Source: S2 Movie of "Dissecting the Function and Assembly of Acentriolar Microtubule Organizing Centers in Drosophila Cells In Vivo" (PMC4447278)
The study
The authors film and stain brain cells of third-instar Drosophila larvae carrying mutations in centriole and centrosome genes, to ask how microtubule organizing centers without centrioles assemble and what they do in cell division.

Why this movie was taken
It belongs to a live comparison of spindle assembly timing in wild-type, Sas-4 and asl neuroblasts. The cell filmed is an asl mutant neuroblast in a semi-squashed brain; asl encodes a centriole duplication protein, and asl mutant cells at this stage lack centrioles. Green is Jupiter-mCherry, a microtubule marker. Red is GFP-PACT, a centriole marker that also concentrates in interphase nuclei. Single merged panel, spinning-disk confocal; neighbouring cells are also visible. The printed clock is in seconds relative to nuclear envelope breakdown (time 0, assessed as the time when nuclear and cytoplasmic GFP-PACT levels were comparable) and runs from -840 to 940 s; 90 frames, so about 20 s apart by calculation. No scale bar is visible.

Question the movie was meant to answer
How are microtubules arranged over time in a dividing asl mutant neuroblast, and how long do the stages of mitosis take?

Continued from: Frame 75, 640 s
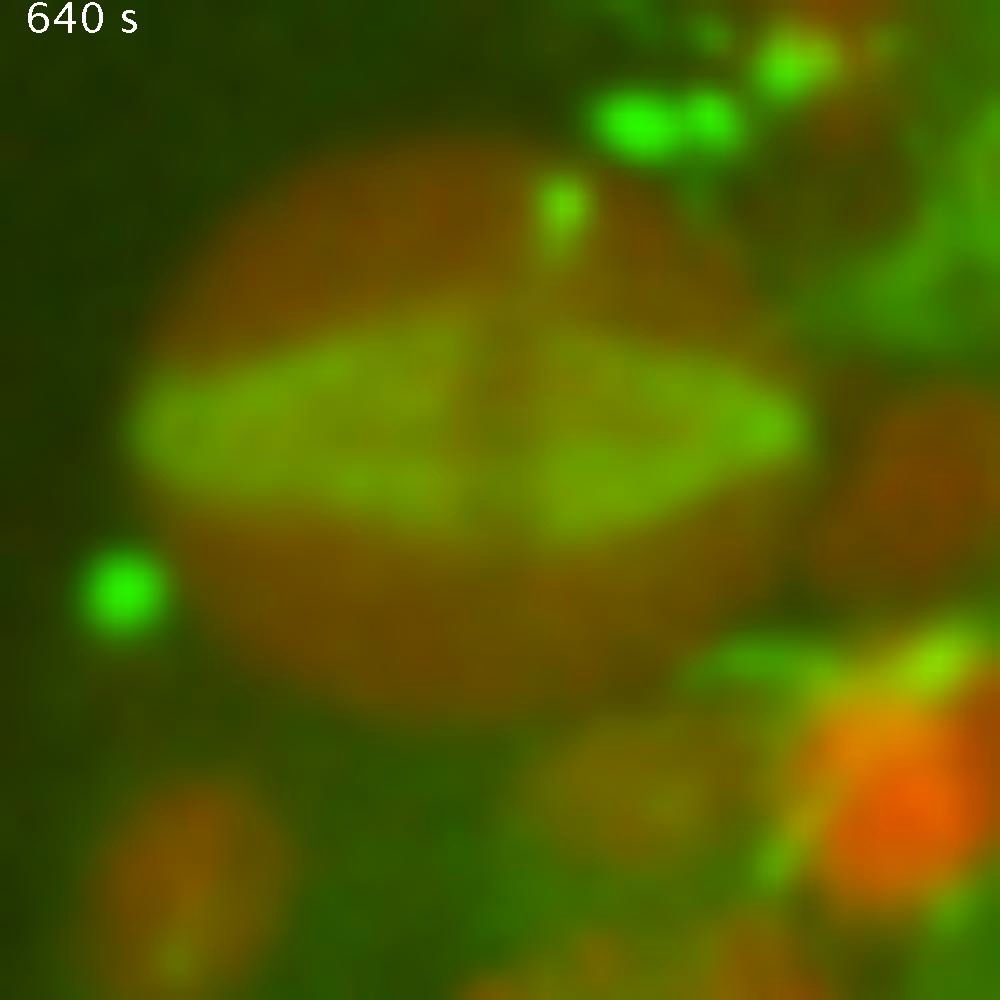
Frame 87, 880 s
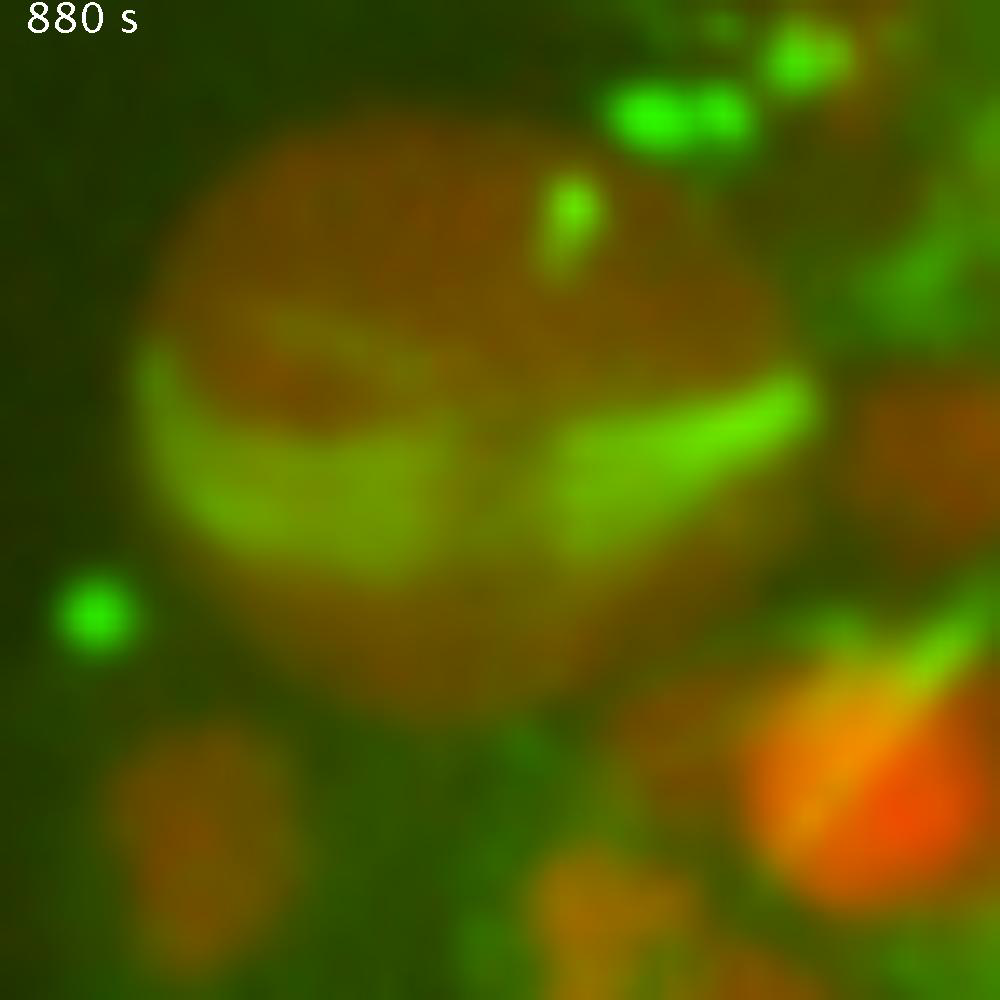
The neuroblast is still holding a bipolar spindle in a nearly round, unfurrowed cell almost 15 minutes after envelope breakdown. In other work wild-type neuroblasts leave mitosis about 6–7 minutes after breakdown (PMC4660220), and slow chromosome attachment or alignment on this acentriolar spindle probably keeps the checkpoint active.

The spindle bows from about 660 s and stays strongly curved from 740 to 840 s, with little change in pole-to-pole distance. It already spans the cell, so microtubule growth and sliding against the cortex could bend it, as could cortical dynein pulling unequally. The broad pole spreads along the cortex, and its bundles separate and close up by 760 s; a thin strand lies apart from that half-spindle from 820 s. This suggests weak minus-end focusing, while the opposite pole stays tapered.

The equatorial gap blurs near 800 s, then clears and widens by 880 s as the spindle straightens. Chromosome separation may be starting, but tilt could also explain it.

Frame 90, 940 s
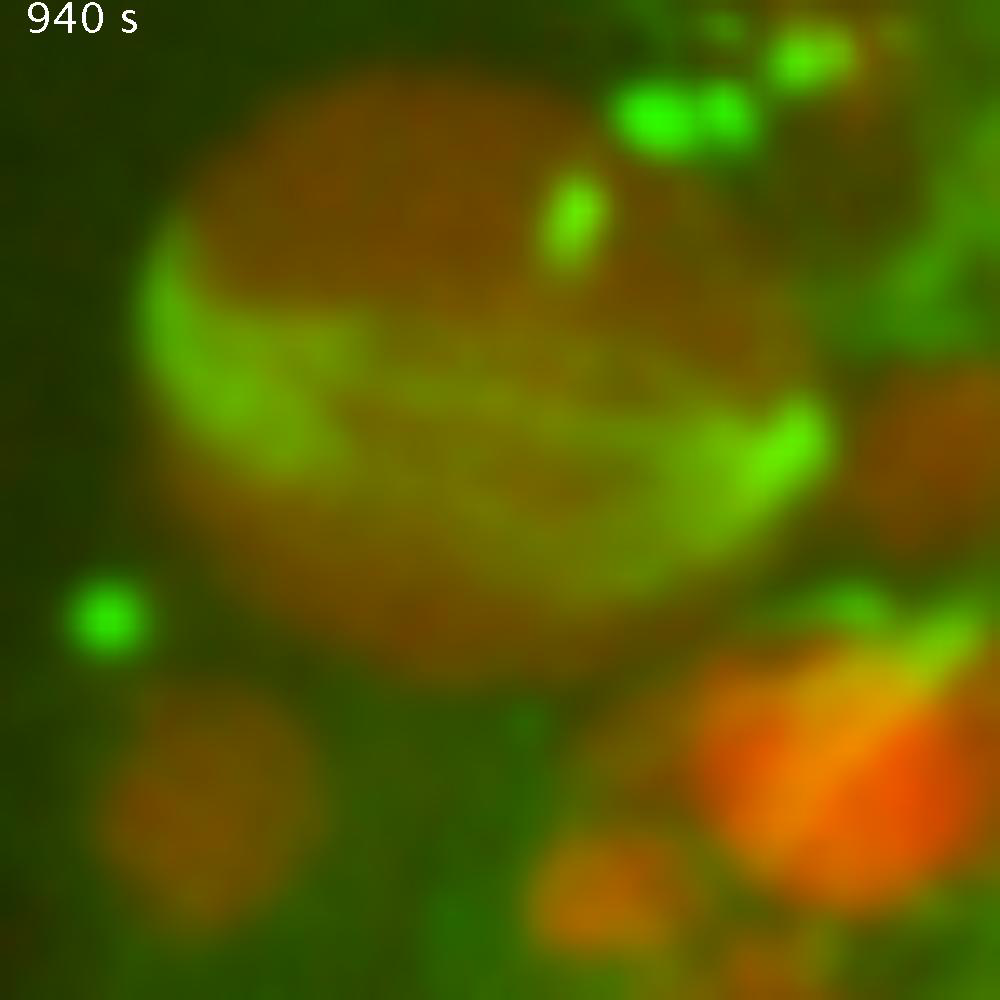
The neuroblast has entered anaphase, so the wider gap at 880 s was probably the start of chromosome separation rather than spindle tilt. The two dense Jupiter half-spindles shrink back toward their poles at 900 and 920 s, and by 940 s the space between them is nearly twice as wide as at 880 s and about two and a half times the metaphase gap. Pole-to-pole distance grows by only about 3%, which fits anaphase A: the checkpoint has released APC/C, cohesin is cut, and kinetochore fibres shorten as they carry chromatids poleward, though the chromosomes are unlabelled. Thin, bowed strands now span the gap and are probably interpolar microtubules forming the central spindle.

Anaphase onset at about 880–900 s implies a long delay, but the acentriolar spindle still became competent to divide. Its poles remain unequal, one spread along the cortex and one compact, and the axis turns by about another 10° while the cortical rod stays put, unincorporated. No furrow has formed when the movie ends, so cytokinesis and daughter-size asymmetry cannot be judged.

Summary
This asl mutant neuroblast builds a working spindle without centrioles, in and around the former nucleus. From -840 s the nuclear envelope confines GFP-PACT to the nucleus, and the cell forms no aster, only diffuse microtubules and a small perinuclear tuft from about -360 s. Nuclear GFP-PACT falls from about -340 s, and its matching rise in the cytoplasm by -80 s shows the envelope barrier failing. After breakdown at 0 s, Jupiter-marked microtubules gather at one nuclear edge at 20 s, reach into the nuclear region at 40 s and form a bent, forked array by 160 s. This fits chromatin-driven nucleation with augmin amplification, though microtubules entering from the cytoplasm could contribute. Sliding and bundling motors probably then organise the array, which spans the cell by 240 s and becomes a compact bipolar spindle by 600 s. The spindle bows between 660 and 880 s, while the checkpoint probably waits for attachments. The half-spindles separate from about 880–900 s, indicating anaphase. Neither pole shows a clear aster or GFP-PACT spot, and no furrow forms by 940 s.

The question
The movie answers the question partly. Microtubules go from a diffuse shell without asters (-840 to -80 s), to patches at the nuclear edge and strands in the nuclear region (20–120 s), a forked array (160 s), a bipolar spindle with unequal poles (600–640 s) and separated half-spindles joined by thin strands (940 s). From envelope breakdown, a connected array takes about 1–2 minutes, a compact bipolar spindle about 10, and anaphase onset about 15, each read to within a few 20 s frames. In other work, wild-type neuroblasts exit mitosis about 6–7 minutes after breakdown, and loss of centrosomes in Sas-4 mutants prolongs mitosis by 30–40% (PMC4660220), so this cell is slow even for an acentriolar one. Prophase onset and metaphase are uncertain without a chromosome marker, and telophase and cytokinesis are not recorded. One cell without a wild-type or Sas-4 comparison cannot establish a typical delay.

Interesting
1. A short microtubule rod near the cortex, seen faintly from 80 s, brightens to about 580 s and never joins the spindle. It lies almost where the perinuclear tuft sat before envelope breakdown. It could be the same non-centrosomal array, left beyond the reach of spindle motors, or a neighbour's process overlying the cell. I am moderately unsure; z-stacks with Cnn or γ-tubulin and a membrane marker would decide.

2. The poles stay unequal, one spread along the cortex and one compact, even in anaphase. The difference is clear in this plane, but its cause is not. Cell polarity might bias pole focusing, or the asymmetry might be chance. Imaging aPKC with Jupiter in many asl cells, with and without Pins or Mud, would test this.

3. The spindle rocks and bows while the rod barely moves: it tilts about 20° by 480 s, swings back about 30° by 820 s, then turns the first way again, by about 20°, to 940 s. Cortical dynein could pull the poles without obvious asters, or growth in a confined cell could buckle the spindle. The movement is fairly certain, the force is not. Laser-cutting one half-spindle should help separate pulling from compression, with Mud or dynein depletion as a further test.

